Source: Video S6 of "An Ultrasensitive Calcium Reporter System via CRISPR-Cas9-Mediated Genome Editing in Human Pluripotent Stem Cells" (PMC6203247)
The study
The authors used CRISPR-Cas9 to insert the calcium sensor GCaMP6s at the AAVS1 locus of H9 human embryonic stem cells, differentiated these into cardiomyocytes, and tested whether the sensor can be used to characterise cardiomyocyte function.

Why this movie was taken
It is one of a set of bright-field and fluorescence videos of cultures without drug, or with 1 or 10 μM isoprenaline, a non-selective β-adrenoreceptor agonist. This is the fluorescence video at 10 μM. Green is GCaMP6s, expressed constitutively and brighter when intracellular calcium rises. There is a single panel with black side borders and no second marker. The printed clock runs from 00:00:00:00 to 00:00:11:17; the last field appears to count frames at 25 per second, so about 11.7 s. No scale bar is shown in the frames.

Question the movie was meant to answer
Does the calcium signal of these cardiomyocytes change over time in the presence of isoprenaline, and if so how much, how often and where in the field?

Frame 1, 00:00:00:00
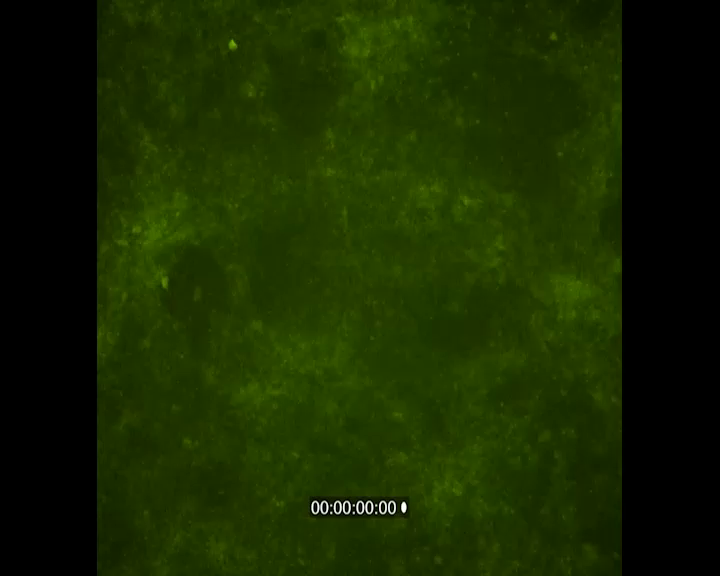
These are cardiomyocytes made from human embryonic stem cells, grown as a dense sheet in which each cell carries its own calcium sensor. In such cultures, cells typically fire spontaneously and pass the depolarisation to neighbours through gap junctions. L-type channels then admit calcium, which triggers further release from the sarcoplasmic reticulum through ryanodine receptors. Calcium binds troponin to drive contraction, then SERCA and the sodium-calcium exchanger clear it. GCaMP6s follows this cycle because calcium-bound calmodulin brightens its fluorophore, although its slow decay can blur fast beats.

Isoprenaline should act through β-adrenoreceptors, cAMP and PKA to speed pacemaking, increase calcium entry and hasten reuptake. The movie asks whether the drug-treated sheet cycles, how strongly and how synchronously.

At clock zero the sheet is probably at or near resting calcium, between beats: GCaMP6s is dim nearly everywhere, with modest brighter patches and no wavefront. One frame cannot prove this, since the low signal has no peak to compare with. The patches may reflect cell density, thickness or sensor level as easily as calcium. The darker areas could be thin, cell-poor or weakly expressing regions, and the few compact bright spots may be rounded, calcium-loaded or dying cells.

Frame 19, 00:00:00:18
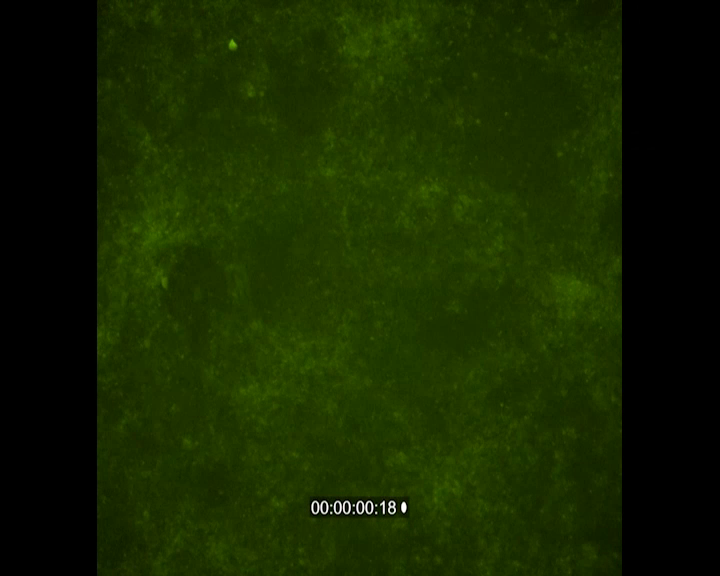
The sheet is probably finishing the decay of an earlier calcium transient. Over about 0.7 s GCaMP6s dims slightly and gradually across most of the field, most clearly in the brighter patches, with no upstroke or travelling front. SERCA and the sodium-calcium exchanger would be removing the last of the cytosolic calcium as the sensor slowly releases its own. This makes my first reading slightly wrong: at clock zero the cells were probably a little above resting calcium.

The fall is small, so bleaching or video compression, which also softens fine detail here, could contribute; a later rise would favour calcium. The patchwork itself persists, which suggests that it partly reflects cell density or sensor level. One compact bright cell stays bright while its surroundings dim, consistent with a cell outside the beating network. Isoprenaline would be expected to speed reuptake, but a shallow tail without a drug-free comparison cannot show that.

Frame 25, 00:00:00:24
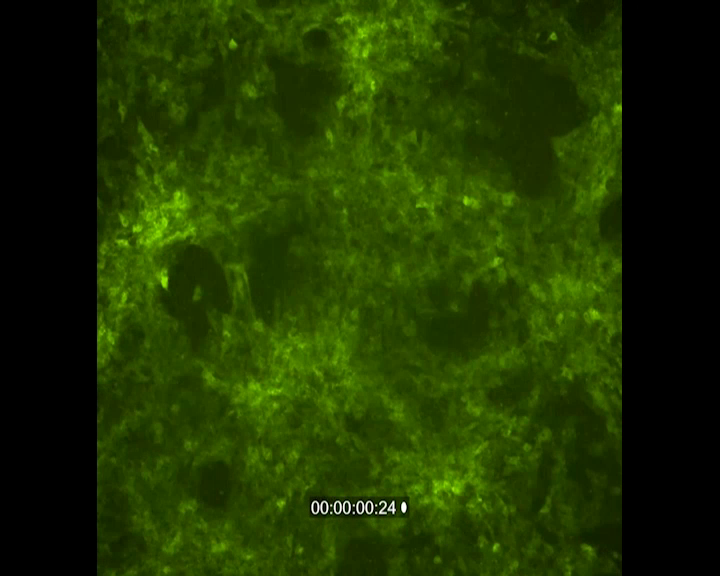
The sheet fires a calcium transient, and its cells fire almost together. GCaMP6s jumps across the whole field at clock 0:19, then climbs in smaller steps until clock 24, with no decay yet. New camera images arrive only about every 0.1 s and are repeated between, so the front is blurred. It is not quite absent: the sheet below the oval dark area is already further through its rise than the cells around the largest dark area. An action potential spreading through gap junctions, opening L-type channels and releasing sarcoplasmic calcium, fits this small delay of tens of milliseconds. The slower later climb probably combines continuing release with the sensor's lag.

This rise supports reading the earlier dimming as calcium decay. The brighter patches gain most, as expected where responding cells or sensor are denser. Sharply bounded areas, including the oval one, stay dark, so they are probably gaps or lack responding cells. A compact cell on the oval's edge brightens with the sheet and is probably coupled to it, whereas the compact bright cell noted earlier barely changes. One beat gives no rate, so isoprenaline's effect remains untested.

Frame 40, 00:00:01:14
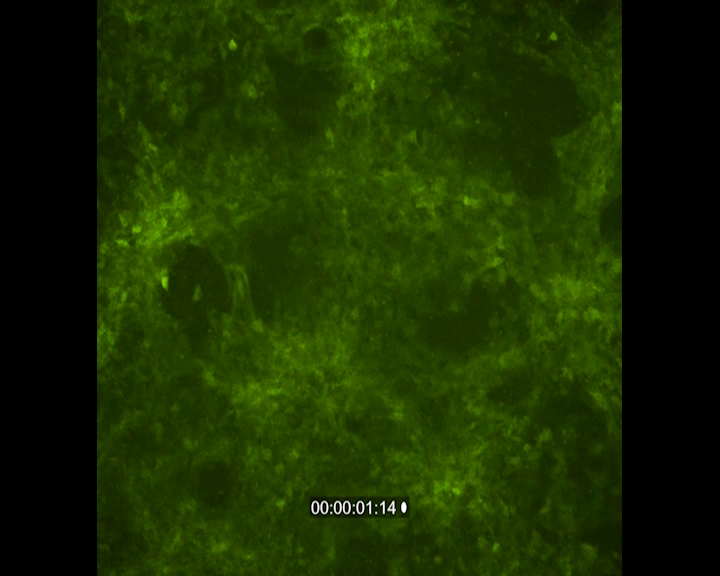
The sheet passes its calcium peak and starts clearing the ion. GCaMP6s stays near maximum for roughly a quarter of a second after clock 24, then dims across the whole field, losing about half of its rise by clock 1:14, with the brightest patches losing most. SERCA is probably pumping calcium back into the sarcoplasmic reticulum while the sodium-calcium exchanger expels some across the membrane. The rounded top and slow fall, against the faster rise, fit removal being slower than release, but GCaMP6s also lets go of calcium slowly, so cytosolic calcium may already be lower than the signal suggests.

Relaxation is nearly synchronous, and its small delays follow the order of firing: the sheet below the oval leads slightly and the cells around the largest dark area trail by tens of milliseconds. The compact cell on the oval's edge dims too, supporting its coupling to the sheet, and the dark areas remain dark. No second upstroke occurs within this 0.6 s, so the beat interval is longer than that, and isoprenaline's expected faster reuptake cannot be judged from one decay.

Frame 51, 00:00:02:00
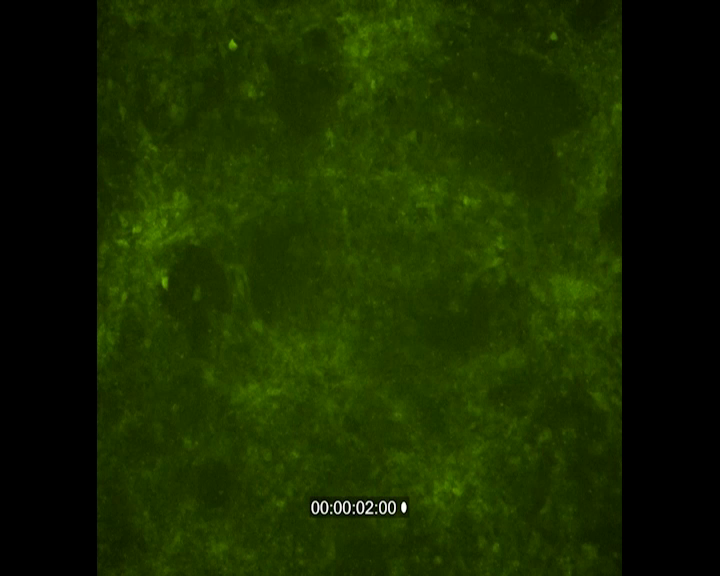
The sheet is part-way through its calcium clearance, with roughly a third of the beat's rise still to lose. GCaMP6s falls clearly across the whole field until clock 1:18, as SERCA and the sodium-calcium exchanger probably remove cytosolic calcium and the sensor lets go of its own. From then until clock 2:00 the signal is flat only because the recording repeats one image, so this plateau is not a slow tail and does not show that diastole has been reached. The brightest patches lose most but keep their pattern, suggesting that this residual pattern partly reflects cell density or sensor level.

Up to clock 1:18 no region refires. The compact bright cell away from the oval still holds its signal while the sheet dims, strengthening the view that it is outside the beating network.

About one second separates the upstroke at 0:19 from the last new image, without a second beat. This interval therefore corresponds to fewer than roughly 60 beats per minute, which alone says nothing about whether isoprenaline sped pacemaking.

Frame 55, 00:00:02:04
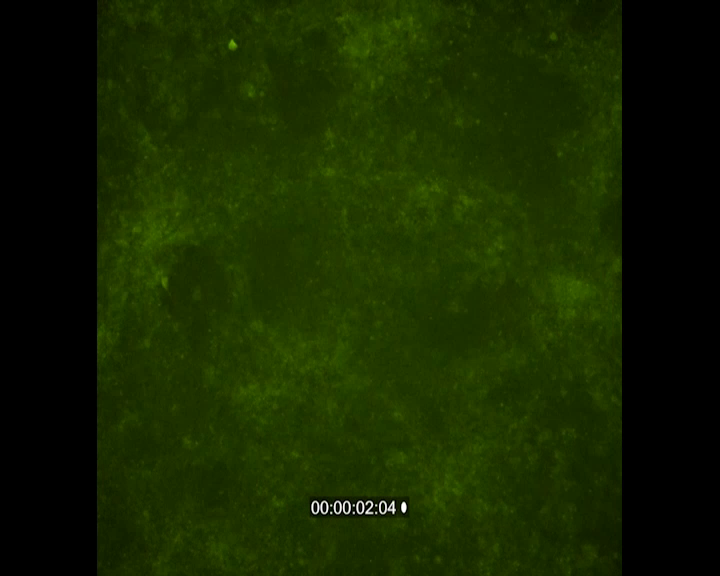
The sheet is now much closer to diastole, with only about a tenth of the beat's rise left. GCaMP6s appears to hold until clock 2:03 and then drop across the whole field at 2:04, most in the brightest patches, because the same image was repeated and this is the first new one for about 0.4 s. The drop is therefore the sum of a decline that went unrecorded, probably smooth removal by SERCA and the sodium-calcium exchanger. It should not be read as a burst of reuptake or an isoprenaline effect, nor as evidence of synchrony.

The compact cell on the oval's edge and a fainter one inside it dim with the sheet, so the oval is not wholly empty, and both cells probably take part in the beat. The compact bright cell outside the oval again holds its signal, which argues against a simple drop in illumination. No new upstroke has begun.

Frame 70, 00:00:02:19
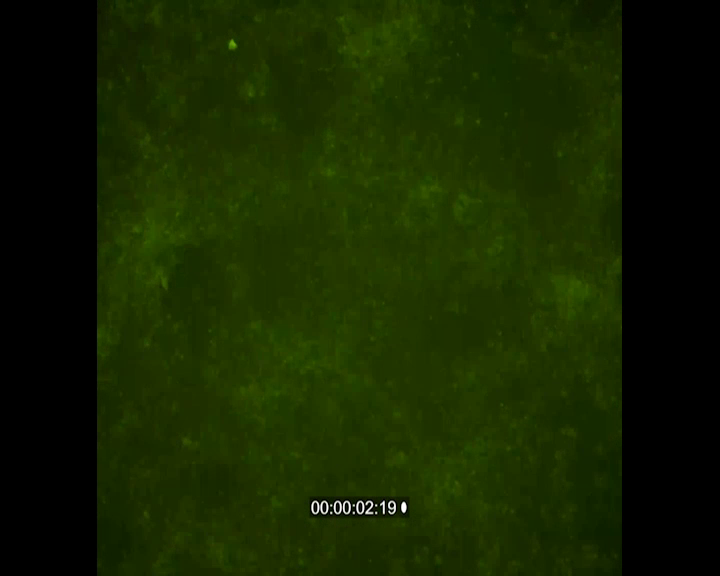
The sheet continues to clear calcium slowly and approaches diastole. GCaMP6s drifts down over this 0.6 s without any sudden step, the brighter patches fading into their surroundings as SERCA and the sodium-calcium exchanger probably remove the last of the load and the sensor lets go of its own calcium. With images refreshing regularly again, the course is gradual, which supports reading the earlier abrupt drop as an unrecorded stretch of a smooth decline. Video compression erases fine detail here, so the faint cell inside the oval disappearing, or small regional differences in dimming, should not be taken as cellular events.

The compact bright cell outside the oval still stands out, so its calcium or sensor level remains largely independent of the beat.

No cell group visibly refires. About 2.0 s have now passed since the upstroke at clock 0:19, so this interval corresponds to no more than about 30 beats per minute. A slow rate by itself does not show that isoprenaline failed, because these cultures can beat more slowly still.

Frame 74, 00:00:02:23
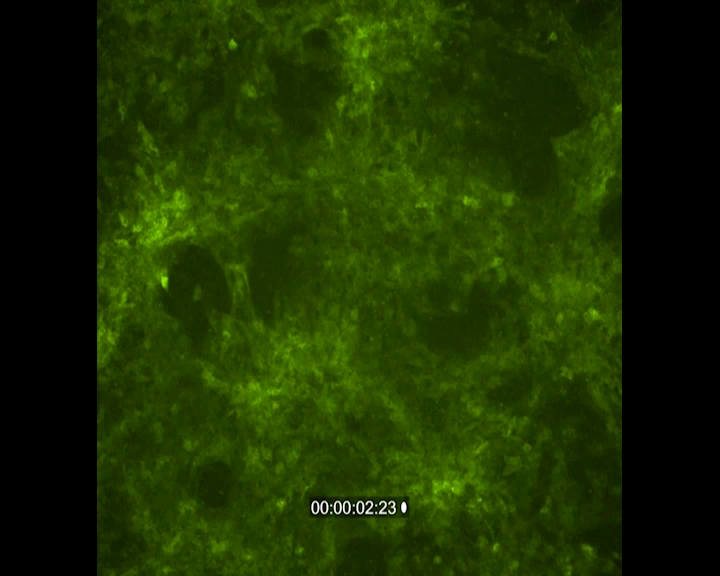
The sheet fires its second calcium transient, giving the first measured beat interval: about 2.0 to 2.1 s, or roughly 29 beats per minute. GCaMP6s rises across the whole field between clock 2:19 and 2:20, holds for two frames, then rises again by 2:23. The hold is one camera image repeated, not two-stage release through ryanodine receptors. In the first image the sheet below the oval is furthest through its rise and the cells around the largest gap and the right edge are least advanced, as in the first beat, so excitation probably enters from the same side.

The same dense patches brighten most. The edge cell, the faint cell inside the oval and the strand of cells beside it all brighten with the sheet, supporting their coupling, while the compact bright cell outside the oval hardly does.

A companion recording of the same field, from its place in the series probably the undrugged one, fires only every 3.7 to 3.9 s. The faster rhythm here therefore fits isoprenaline speeding the pacemaker, although separate recordings could also differ through temperature or time in culture.

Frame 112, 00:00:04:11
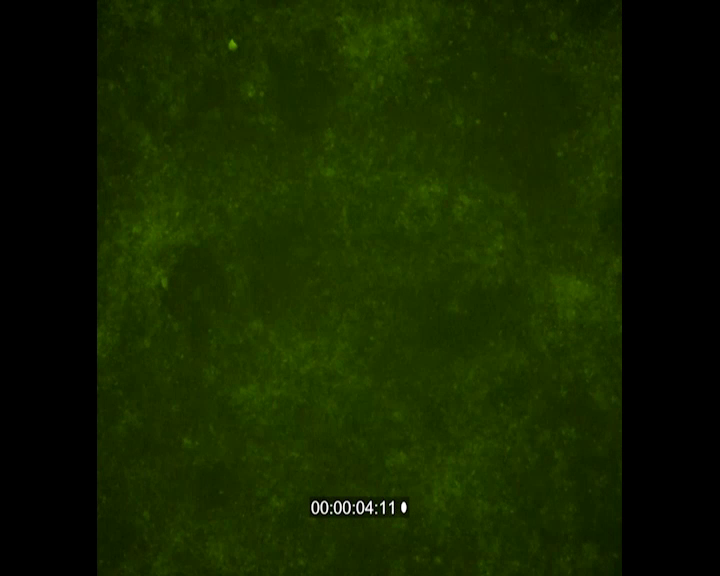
The sheet completes its second calcium transient and returns close to diastole. GCaMP6s climbs to a maximum around clock 3:04, has lost about a fifth of its rise by 3:11, falls steeply by 3:17, then fades ever more slowly to 4:11. That slowing fits SERCA and the sodium-calcium exchanger having less calcium left to remove, smoothed by the sensor's slow release. The signal takes about half a second from peak to lose half of its rise, much as in the first beat, so calcium cycling repeats with a similar shape.

The brightest dense patches lose most. One patch near the sheet's right edge swings less than the patch above the oval, recovers slightly later than the rest and ends among the brightest, so its cells probably fire late and have a higher resting signal. The oval's edge cell and inner cell fade with the sheet, while the compact bright cell outside it persists.

No third upstroke appears within about 1.6 s of the second, so the beat has not visibly accelerated. Faster reuptake under isoprenaline is not apparent from this decay.

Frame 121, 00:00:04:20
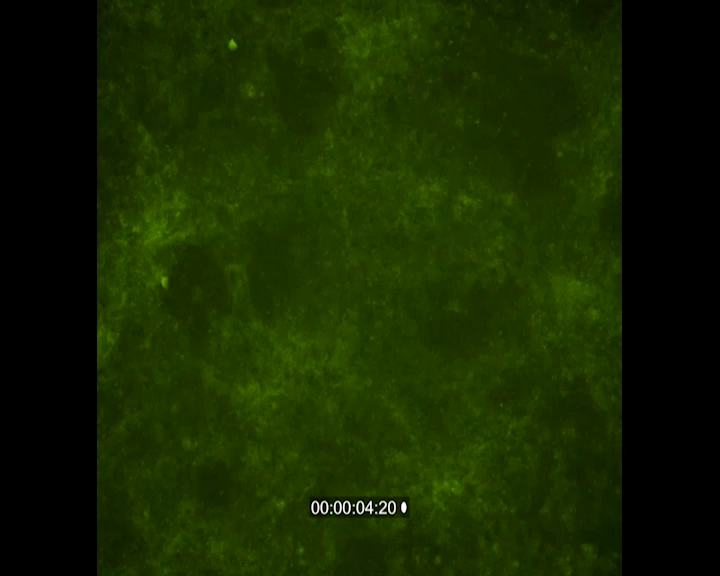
The sheet rests near diastole, then fires its third calcium transient. GCaMP6s is almost flat until clock 4:17, so SERCA and the sodium-calcium exchanger have little left to clear. It has risen by 4:20, putting this upstroke about 2.0 s after the second, again roughly 30 beats per minute. Two similar intervals suggest a steady pacemaker with no visible acceleration, as expected if isoprenaline had already reached a stable effect.

This image catches only the foot of the beat, about a quarter of the full rise, and so shows the firing order well. The sheet below the oval is furthest along, while the cells around the largest gap have barely begun, which suggests that excitation enters from the first side and reaches the second last. The oval's edge cell, inner cell and neighbouring strand reappear early, further supporting their coupling. The patch near the right edge has changed little so far, which fits late firing, a high resting signal, or both. The compact bright cell outside the oval again ignores the beat.

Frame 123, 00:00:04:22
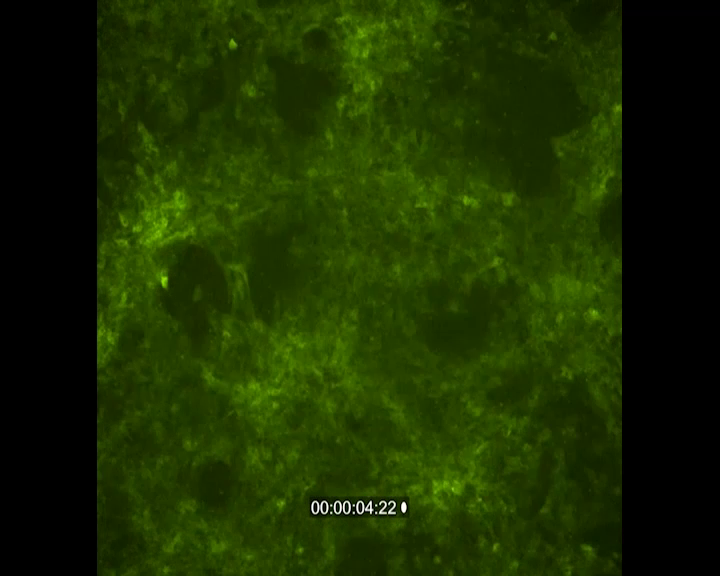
The sheet's third calcium transient is climbing steeply. By the next camera image GCaMP6s has gone from about a quarter to two thirds of its full rise, brightening strongly across the field. L-type entry and ryanodine-receptor release are probably still outpacing SERCA and the sodium-calcium exchanger, while the sensor, slower to bind than calcium is to rise, catches up. With images only about 0.1 s apart, this step is not a release rate.

The dense cells above and below the oval gain most, as before, while the gaps stay dark and their borders sharpen, so the rise comes from cells rather than from brighter illumination. The oval's edge cell, inner cell and neighbouring strand climb together. The sheet below the oval still leads, and the cells around the largest gap still trail by a few tens of milliseconds. The right-edge patch now brightens clearly but is less far through its rise than the dense patches, so its cells join the beat late. The compact bright cell outside the oval rises no more than light scattered from its neighbours would explain.

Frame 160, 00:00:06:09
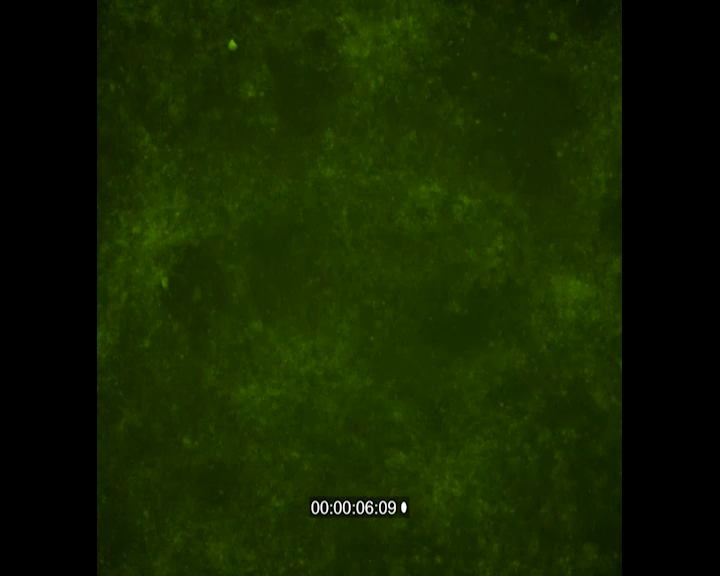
The sheet completes its third calcium transient and relaxes almost to diastole. GCaMP6s climbs until about clock 5:03, stays near that level at 5:09, drops markedly by 5:22, then fades more slowly to 6:09. Calcium release and entry have probably given way to removal by SERCA and the sodium-calcium exchanger, with the sensor's slow unbinding broadening the top and stretching the tail. Peak timing and decay closely resemble the second beat's, so cycling shows no obvious quickening of recovery.

At the peak, the patch near the right edge is bright with the sheet, having gained about as much as the patch below the oval, so its cells take a full part in the beat. It recovers about 50 ms later than the sheet as a whole, roughly as expected from its late firing. It still stands out at 6:09, when its own swing is almost spent, which points to a higher resting signal more than to slow clearance. The oval's edge cell, inner cell and neighbouring strand fade together, while the compact bright cell outside persists.

No fourth upstroke is visible about 1.6 s after the third, which fits the 2 s rhythm.

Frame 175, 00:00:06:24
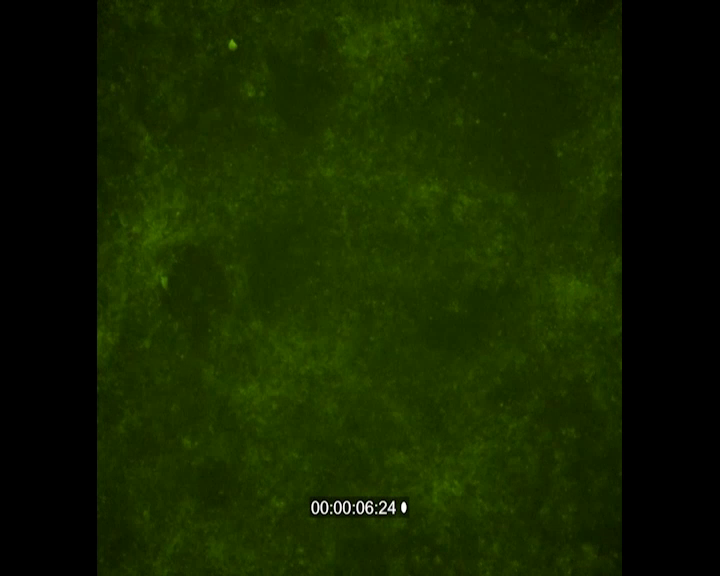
The sheet spends most of this interval near diastole and begins its fourth calcium transient at the end. GCaMP6s drifts slightly lower until clock 6:19, as SERCA and the sodium-calcium exchanger clear the last of the previous load. At 6:22 the sheet below the oval brightens a little, the oval's border sharpens and its edge cell stands out, with no further change by 6:24 because the image is repeated. The rise is small, about a tenth of the third beat's size, but it is strongest on the side that led the earlier beats and weakest around the largest gap, so it is probably the true foot of an upstroke; a steep climb next would settle it.

If so, the third interval is about 2.1 s, roughly 29 beats per minute. That differs from the earlier intervals by less than the roughly 0.1 s between camera images, so the pacemaker is neither clearly delayed nor speeding up. The compact bright cell outside the oval remains unchanged.

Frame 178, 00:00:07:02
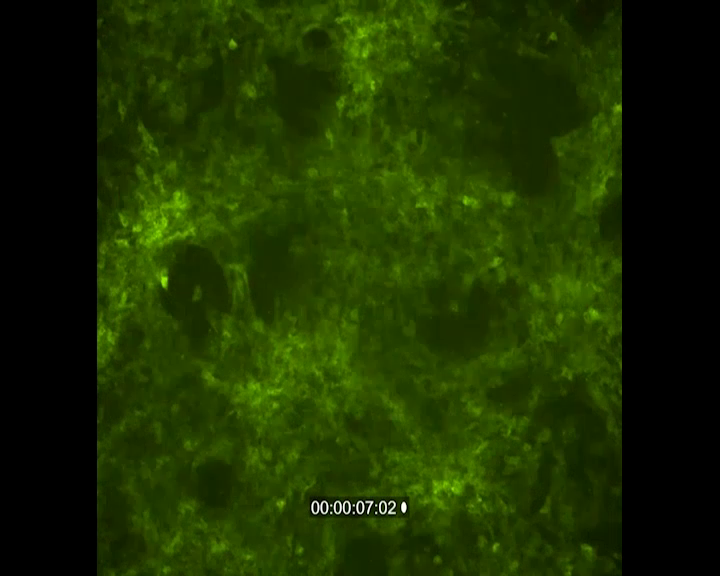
The sheet fires its fourth calcium transient, confirming that the slight brightening at clock 6:22 was its foot. GCaMP6s jumps across the whole field from 6:24 to 7:00, then climbs further by 7:02, as L-type entry and ryanodine-receptor release outpace removal. Each jump is the change between camera images about 0.1 s apart, so it is not a release rate.

Matching the steep phases (4:22 and 7:00) gives an interval of about 2.1 s, or 28 to 29 beats per minute. The difference from the two earlier intervals lies within the image spacing, so the rhythm is steady, and isoprenaline is not progressively speeding it here.

The oval's edge cell, inner cell and neighbouring strand rise together again. The sheet below the oval leads once more, while the cells around the largest gap and the right-edge patch are about 30 ms behind the field as a whole, so the same route of excitation is used from beat to beat. A compact cell beside the largest dark gap also brightens, with the late group, so compact shape alone does not mark a cell as uncoupled; the one outside the oval rises hardly at all.

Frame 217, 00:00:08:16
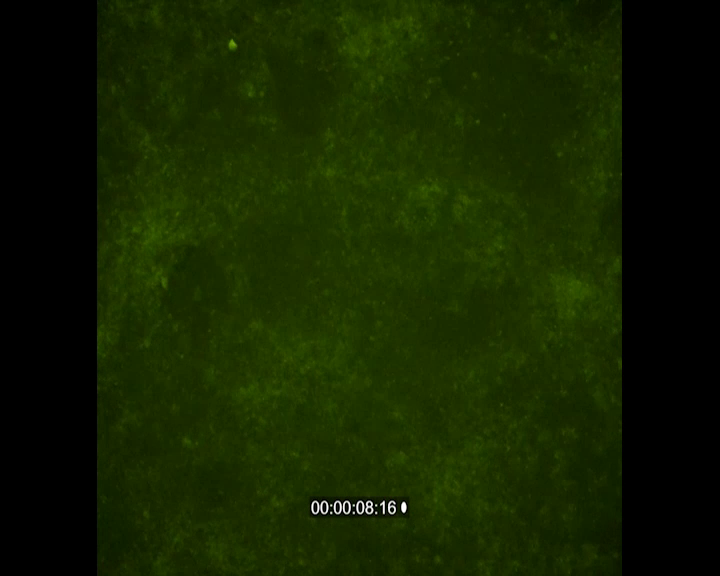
The sheet tops out its fourth calcium transient and then relaxes almost to diastole. GCaMP6s still rises from clock 7:02 to about 7:09, has lost about a quarter of its rise by 7:15, falls steeply through 7:21 to 8:03, and changes little between 8:10 and 8:16. Release and entry have probably given way to SERCA and sodium-calcium exchange, with removal slowing as the load runs out. The peak comes about 0.3 to 0.4 s after the steep upstroke and the fall takes about half a second to pass halfway, as in earlier beats, so calcium handling shows no obvious change.

The dense patches lose most, while the right-edge patch passes its halfway point about 50 ms late and again stays among the brightest. Both features repeat each beat, so late firing and a higher resting signal are probably stable local properties. The oval's edge and inner cells fade but remain faintly visible, and the compact cell beside the largest gap dims too, supporting its coupling. The one outside the oval persists.

No fifth upstroke appears within 1.6 s, as the 2 s rhythm predicts. The resting level here is lower than before the second beat, in the gaps as well as the sheet, which suggests bleaching or a fading lamp rather than falling diastolic calcium.

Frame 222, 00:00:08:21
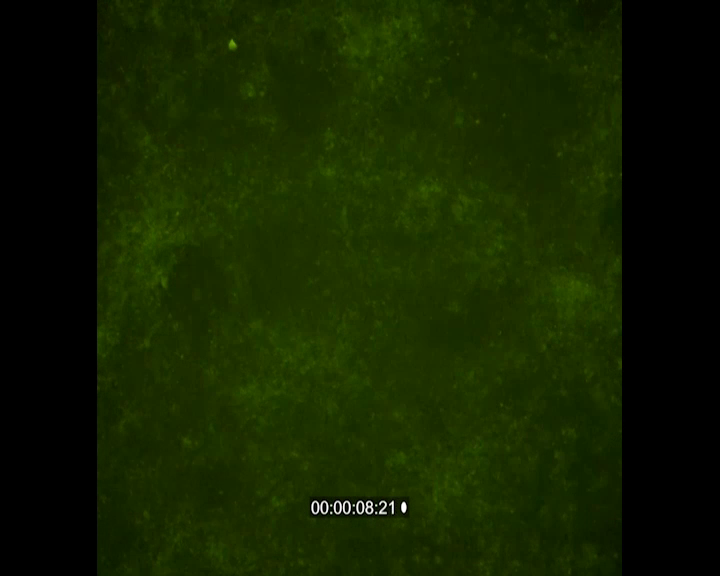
The sheet stays near diastole, waiting for its fifth beat. Over these 0.2 s GCaMP6s shows no coordinated rise and at most a very slight further fading. SERCA and the sodium-calcium exchanger therefore probably have little of the fourth load left to remove, and calcium entry has not yet restarted release across the sheet. The small patches that soften or sharpen between the oval and the right edge change in no consistent direction, so they are more likely video compression than local calcium release.

About 1.8 s have passed since the fourth beat's steep rise at clock 7:00, so this interval too corresponds to fewer than about 33 beats per minute. With the 2.0 to 2.1 s rhythm seen so far, the next steep rise would be due around 9:00 to 9:03. The pacemaker has not quickened, but a steady isoprenaline response remains possible.

